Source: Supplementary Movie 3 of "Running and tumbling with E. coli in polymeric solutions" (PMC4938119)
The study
The authors track E. coli swimming in buffer and in polymer solutions, and use tethered cells and single labelled polymer molecules to test how fluid properties and cell motility affect each other.

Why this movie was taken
It looks at single polymer molecules close to one cell. The bacteria are a mutant (strain PL4) with sticky flagella, which tether to a surface, and a motor that always stays in the 'run' state. The polymer is λ-DNA stained with YOYO-1, suspended in buffer. Left panel: bright field first, where cells are dark rods, then fluorescence, where DNA molecules are bright blobs. Right panel: a plot of tracked positions, cell tip in red/orange and polymer centre of mass in blue, with inset DNA snapshots t1 to t6 (0.4 s apart according to the paper); l marks a measured polymer length. Labels: 6x slow, cell 2 µm long; scale bars 2 µm (tracks) and 4 µm (insets). The frame interval is not stated.

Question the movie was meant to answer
Does a tethered, rotating cell affect the position and shape of nearby polymer molecules, and if so how?

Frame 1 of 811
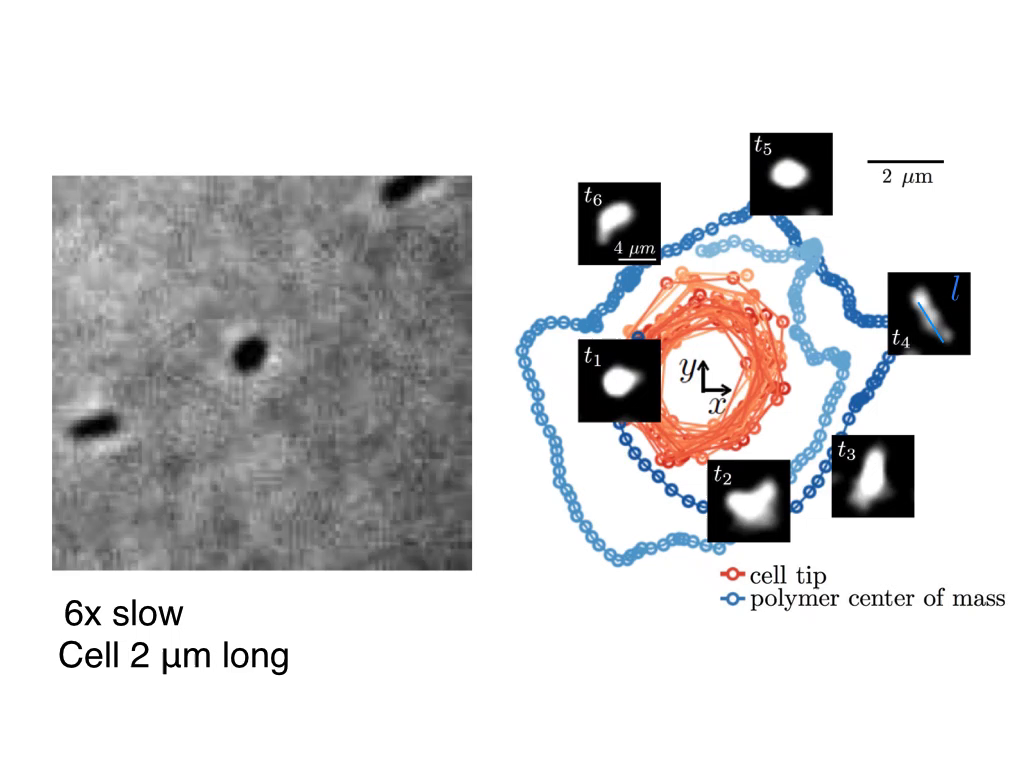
An E. coli cell held to the surface by a sticky flagellum works as a tiny stirrer. The ion-driven motor normally spins the filament, but when the filament is fixed the motor turns the cell body instead. PL4's motor is locked in the run state, so rotation should keep one direction, without the reversals that cause tumbles. At this scale viscosity dominates, so the turning body should drag nearby fluid around with it. λ-DNA, tens of kilobases long, rests as a loose, roughly micrometre-sized coil. Shear can stretch it, while thermal motion pulls it back to a coil. The experiment asks whether one cell's flow can carry and deform such molecules.

Three cells are visible here in bright field. The central one looks short and rounded beside its rod-shaped neighbours, probably because it is tilted out of the focal plane. A single frame cannot show whether any cell is rotating, and the unlabelled view does not reveal the DNA.

The plot already summarises the result: the cell tip circles at about 2 µm radius, fitting a 2 µm cell pivoting near one end, while a DNA molecule travels around outside it, compact at t1 and t5 but extended at t4.

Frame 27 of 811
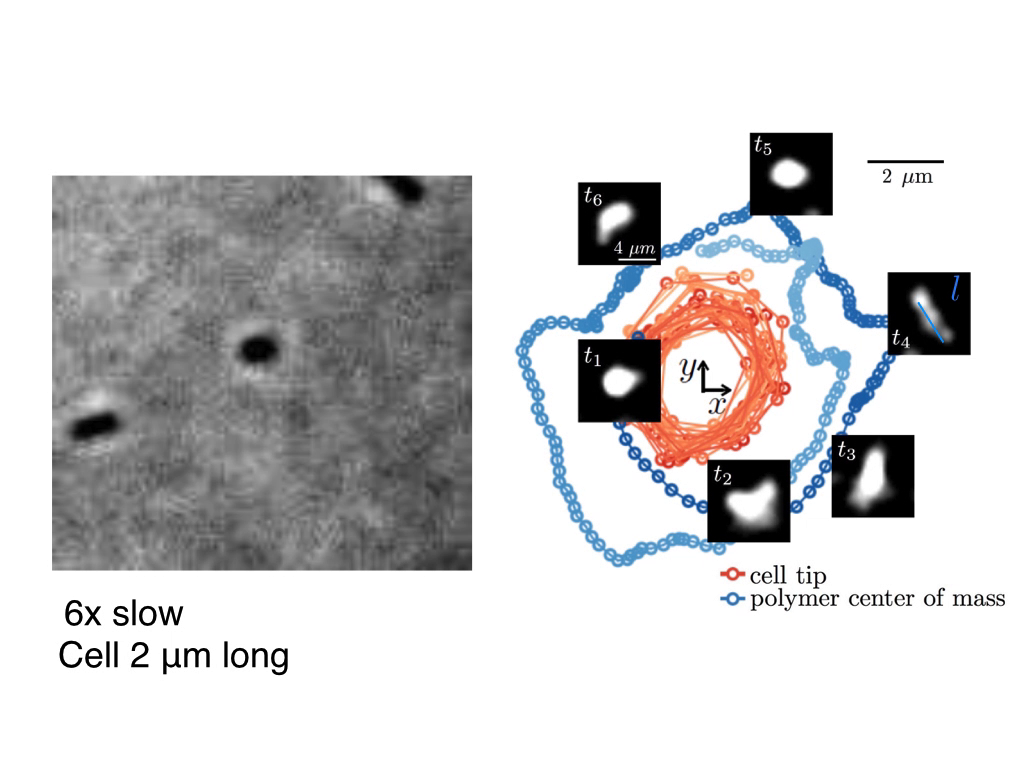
Two of the three cells are now visibly turning, which is what a working motor does to the body when its flagellum cannot move. The cell at the field edge swings steadily through roughly a third of a turn. The central cell's short profile circles a small spot and completes about one and a half turns in the same time. Both go the same way, counterclockwise in this view, with no clear reversal, as expected of a run-locked motor. The third cell keeps its angle, so it is probably stuck by its body or has no driving motor.

The central cell's small orbit and mostly short outline support a body tilted up from the surface. The tilt is not constant: the profile lengthens once, as the body passes the far side of its orbit, then shortens again. A steeply tilted body sweeps less fluid and meets less drag, which could explain its faster turning, though body length and motor torque may also differ. It is the only turning cell that lies wholly in view, so it is probably the tracked one. Any fluid stirring remains inferred, since the DNA is still unseen.

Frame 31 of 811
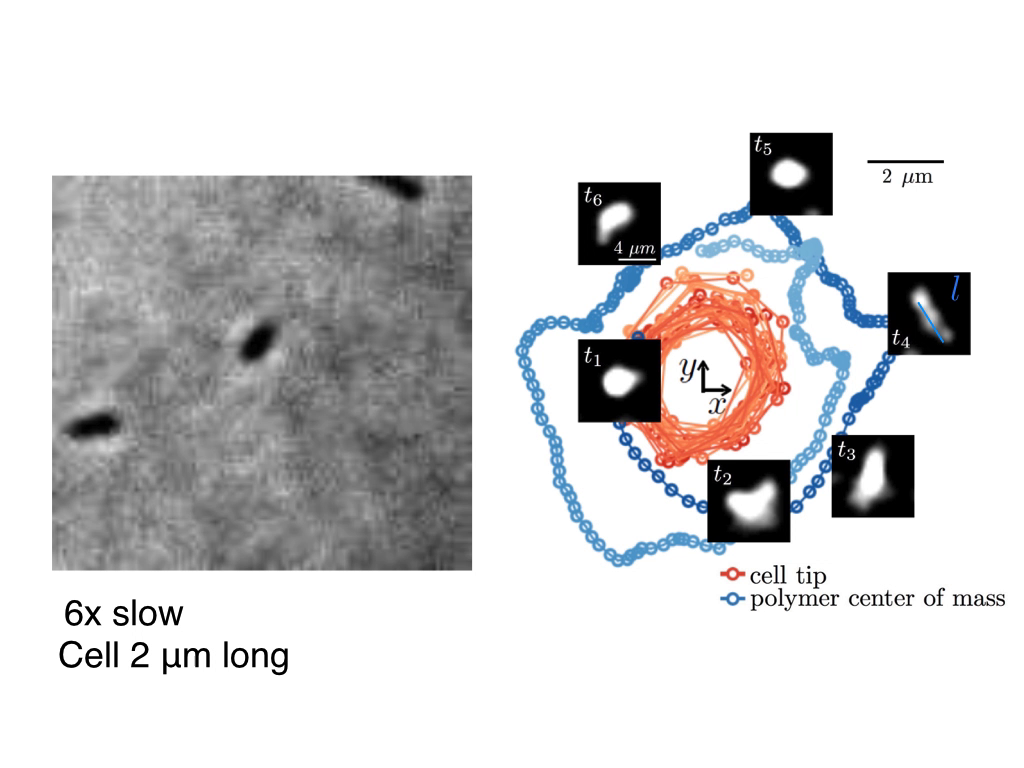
The motors keep driving both tethered bodies in the same direction, with no sign of reversal. The central cell's long axis turns counterclockwise by very roughly 45°, while the edge cell turns by perhaps 10 to 15°. Both match the rates inferred earlier, suggesting that each motor works against a fairly steady viscous load.

The central cell's posture changes again. Its short, rounded profile lengthens to nearly that of the neighbouring rod, so the body has probably tipped closer to the surface. This comes a little under one turn after the previous lengthening and at a similar stage of the orbit. A rigid cell spinning at constant tilt about an axis perpendicular to the surface would keep its projected length. This cell therefore probably wobbles, through the flexible hook and tether, or turns about an inclined axis, and its drag and the fluid it sweeps probably vary through each turn.

The third cell shows only a slight shift, with no sustained rotation. The DNA remains invisible in bright field.

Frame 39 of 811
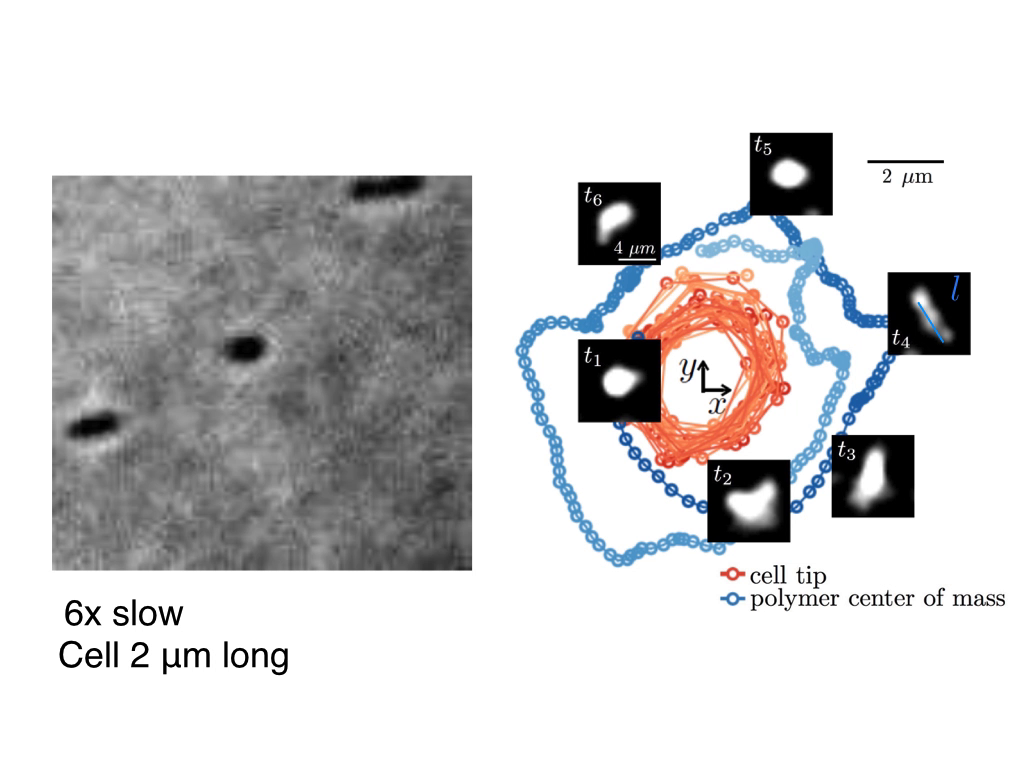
Both motors continue to turn their cell bodies counterclockwise without pausing or reversing. The central cell sweeps its long axis through roughly 135°, while the edge cell turns about 35° and swings more of its rod into view. The central cell is still three to four times faster, so each motor probably continues to balance its own nearly constant viscous drag. In other work on tethered E. coli, a run-state motor turns the body counterclockwise when seen from the fluid side. The direction here fits PL4's lock if this view has that orientation and is not mirrored.

The central cell lengthens near the start, then shows one faint, tapering end midway, and finishes short and blunt. This return to a short profile supports a wobbling tilt, with one end probably rising out of focus. It also shows that the lengthening was temporary, rather than the body settling onto the surface.

The third cell only jitters, as expected if its body is stuck. The DNA's response still cannot be seen.

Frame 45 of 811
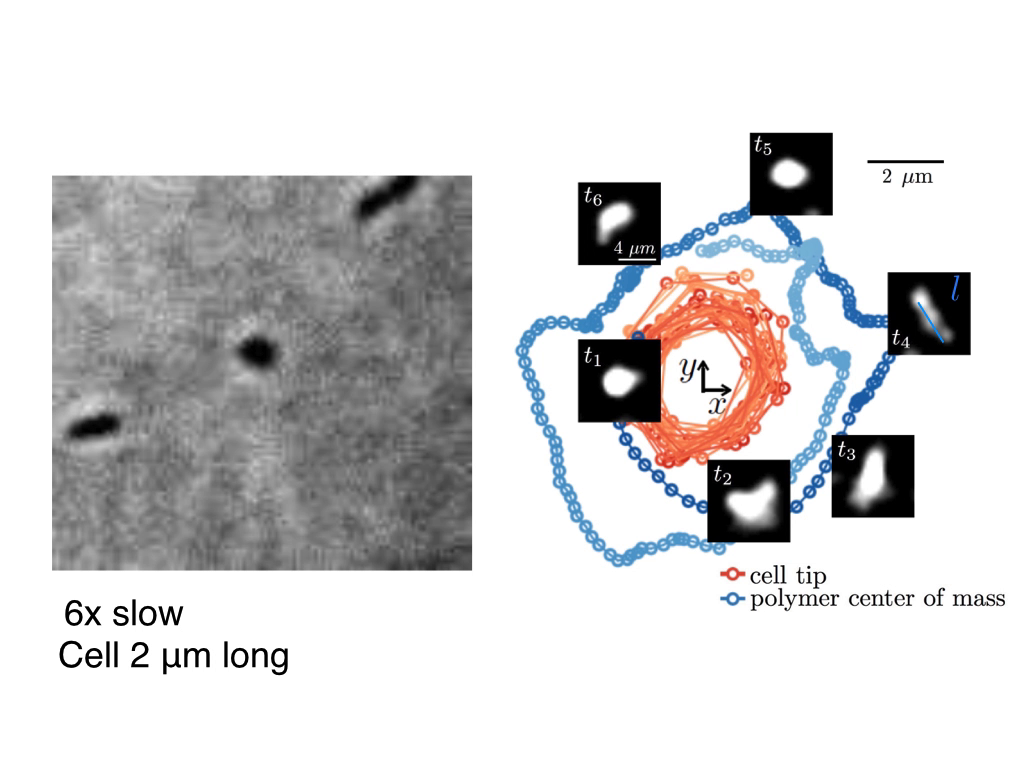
Both motors keep driving their bodies counterclockwise, still without a reversal. The edge cell turns about another 30°. The central cell's body swings from one side of its small orbit, through the near side, to the other, while its short axis reorients by very roughly 140°, so it remains about four to five times faster. The edge cell's change looks uneven from frame to frame, but uneven sampling in the movie could produce this, so it is not evidence that the motor's speed changed.

The central cell stays short and becomes almost round midway, as expected if its body is now standing nearly on end over its tether. If its wobble is locked to the rotation, the longer profile should return as the turn completes; if it is due to random tether flexing, it need not. In this upright posture, the body probably stirs mainly the fluid close to its own axis.

The third cell remains stuck, and the DNA is still unseen.

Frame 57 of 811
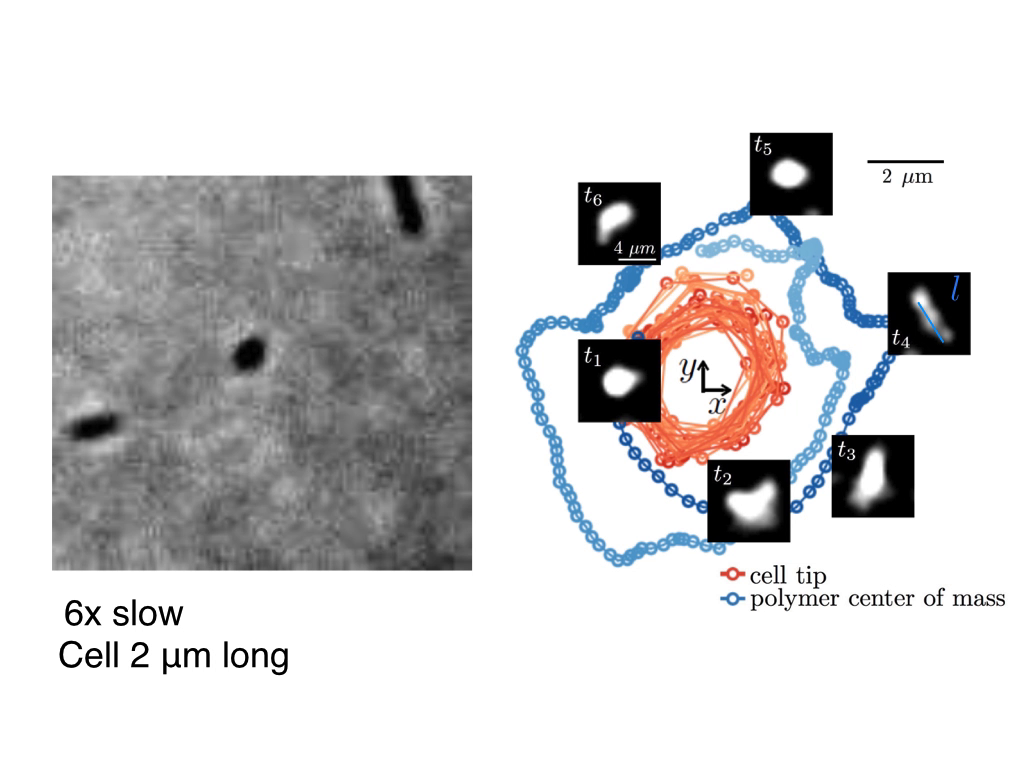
The central cell's wobble appears to be tied to its rotation. The motor carries its body counterclockwise through about two thirds of another turn, and the profile lengthens as the body passes the far side of its orbit, then shortens again on the way round. This is the third lengthening at about that stage, each coming close to one turn after the last, as a slanted turning axis or a tether that bends the same way each cycle would produce. Random tether flexing is now unlikely. The stirring flow probably pulses once per turn.

The edge cell swings about 75° the same way, still several times slower, and its uniformly dark, straight rod suggests that it lies nearly flat. It is also a longer cell, about one and a half times the length of the stuck neighbour. A rod's rotational drag rises roughly with the cube of its length, so its size and flat posture could explain the slower turning without a weaker motor.

Neither motor visibly reverses, the third cell stays stuck, and the DNA is still unseen.

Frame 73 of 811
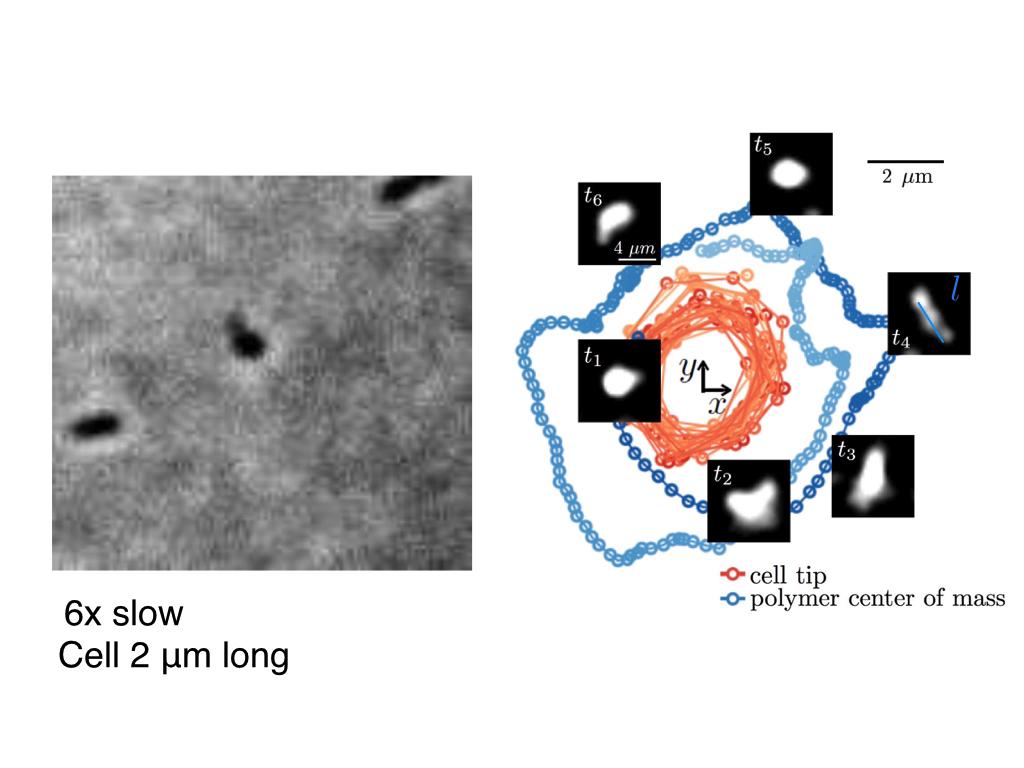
The central cell's wobble repeats again: as its motor carries the body counterclockwise through most of another turn, the profile goes from nearly round to elongated at the far side of the orbit, then blunt again. A fourth lengthening, about one turn after the last, strengthens the case for a tilt locked to rotation. One end fades in the later views, probably because it leaves the focal plane.

The edge cell turns roughly 95° the same way, and both of its ends now swing through the field while its midpoint moves little. It therefore pivots well inside its length, with a longer arm on one side. An inner pivot lowers drag compared with swinging from one end, but the rod's greater length still adds drag, so size remains a fair explanation for its slower turning. Both cells advance quickly and then slowly at the same moments, suggesting uneven movie sampling rather than changes in motor speed.

No reversal appears, the third cell remains stuck, and the DNA is still unseen.

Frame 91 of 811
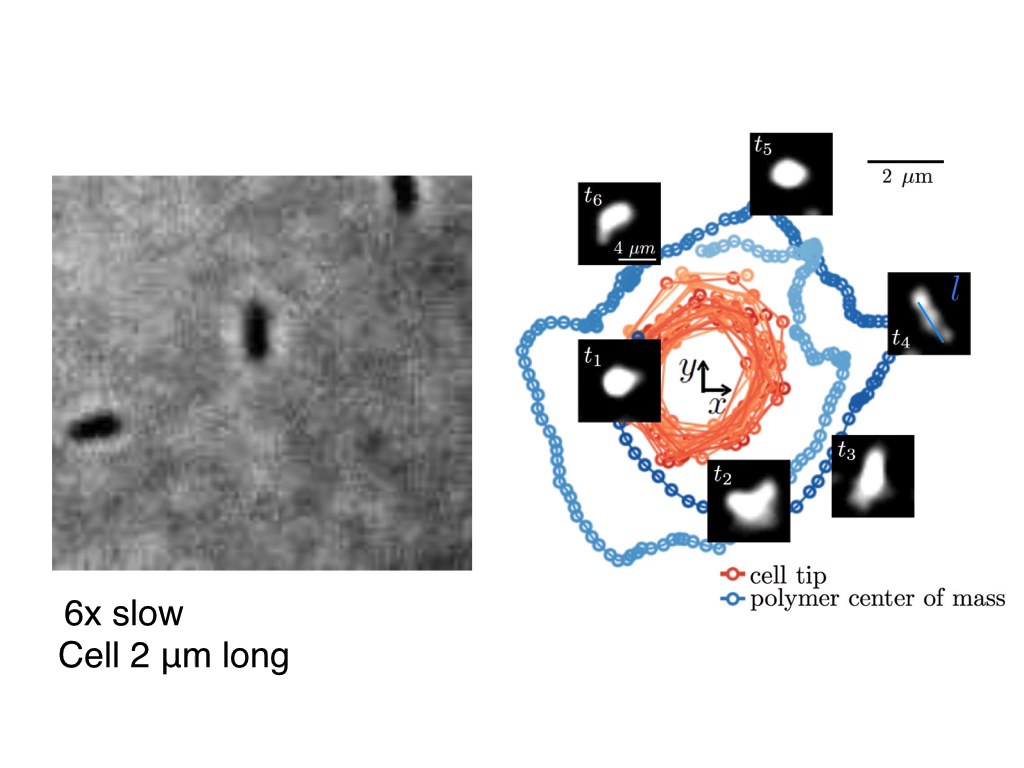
The run-locked motor carries the central cell's body counterclockwise through nearly another full turn, and its tilt again follows the rotation. The body is nearly round on the near side of its orbit, then lengthens toward the far side, the fifth lengthening at about that phase. This time the body finishes uniformly dark and a little longer than the stuck neighbour, so it now lies almost flat with both ends in focus. If the body is rigid, going from nearly upright to nearly flat within one turn requires a turning axis leaning by tens of degrees. Its outer tip therefore reaches farther on the far side, so the stirring is probably lopsided as well as pulsed.

The edge cell turns about 75° the same way. Its visible short end follows an arc of only about a third of its length in radius, so it pivots about a third of the way along the rod. Neither motor reverses, the third cell stays stuck, and the DNA remains unseen.

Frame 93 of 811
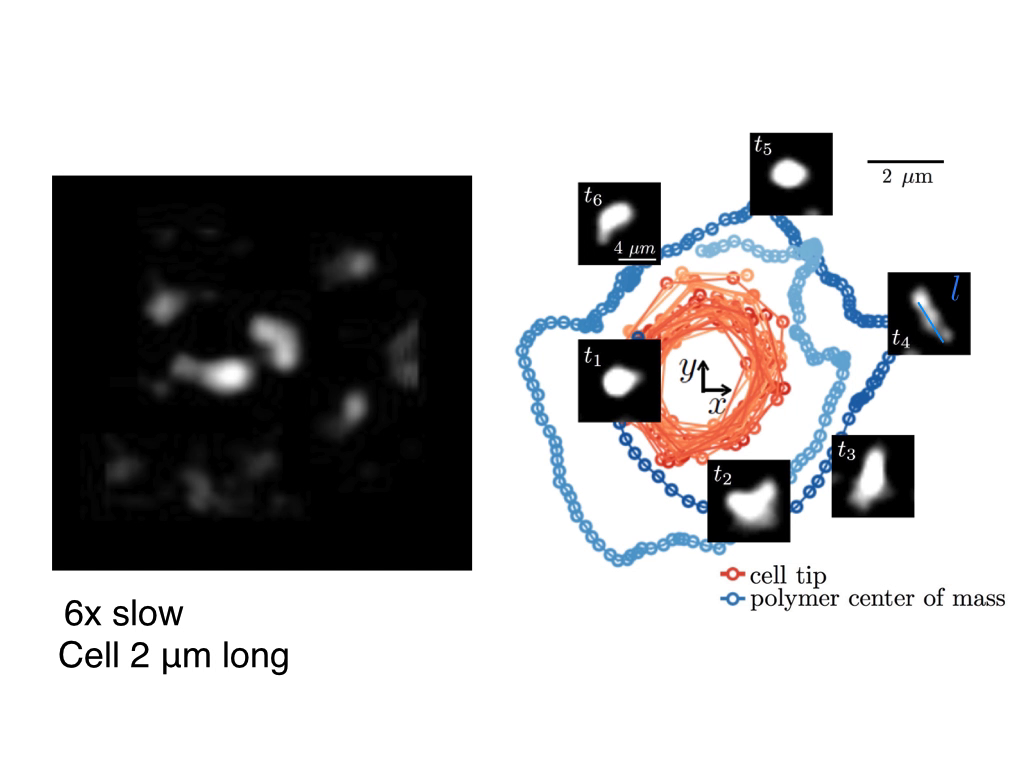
The DNA in the surrounding fluid can now be seen, because the view has switched to fluorescence and YOYO-1 lights up molecules that bright field missed. At least five separate molecules or small clusters are scattered through the field. Their differing brightness and blur probably reflect depth, as expected for polymers suspended freely. The rods have disappeared only from view. YOYO-1 does not normally cross intact membranes, so living cells should stay dark.

The two brightest molecules lie close to where the central cell was turning, and neither is a simple round coil. One is bent like a hook, and the other has a compact head with a dimmer tail. Both span roughly a cell length if the scale is unchanged, far short of λ-DNA's contour of about 16 µm or more, so they are at most partly unravelled. The cell's shear could cause this, but thermal fluctuation or two overlapping molecules could look similar. A single fluorescence view cannot show whether they are being carried around.

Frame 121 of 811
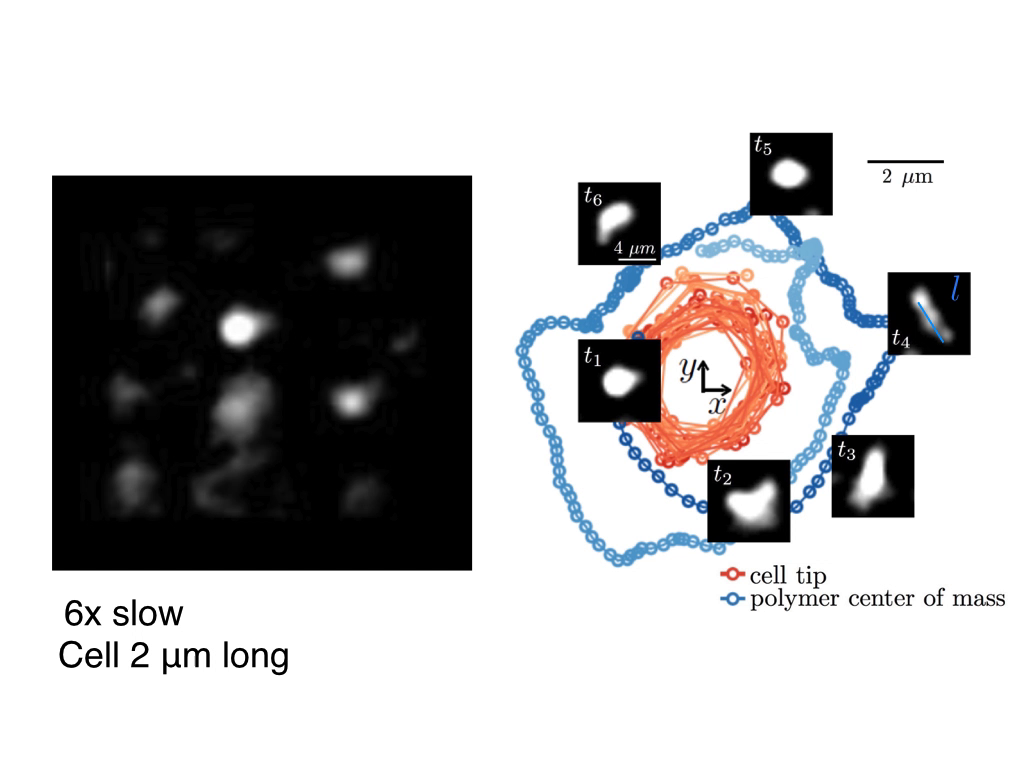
The fluid beside the central cell now appears to circulate and carry DNA with it. The two brightest molecules move in opposite directions on opposite sides of a common centre, together tracing a counterclockwise swirl close to where the cell was turning. The hook-shaped one goes through nearly a quarter of a turn within half a rod length of that point. The outlying molecules fluctuate with little net displacement, so a general drift is unlikely. This sense matches the cell's rotation in bright field, and the flow should weaken with distance from the cell, but the body itself cannot be seen here.

The hook-shaped molecule gathers its arm into a bright head with a shrinking tail, then ends almost round, in exactly the shape of inset t1, so it is the tracked molecule. This favours one partly stretched molecule recoiling, with thermal forces pulling its chain back into a coil when shear eases, although a tilt out of view could also shorten it. For much of the interval, both tails trail their heads, as expected if different parts of a chain feel different flow speeds.

The second molecule abruptly dims and broadens, probably by leaving the focal plane, so this is not evidence of stretching.

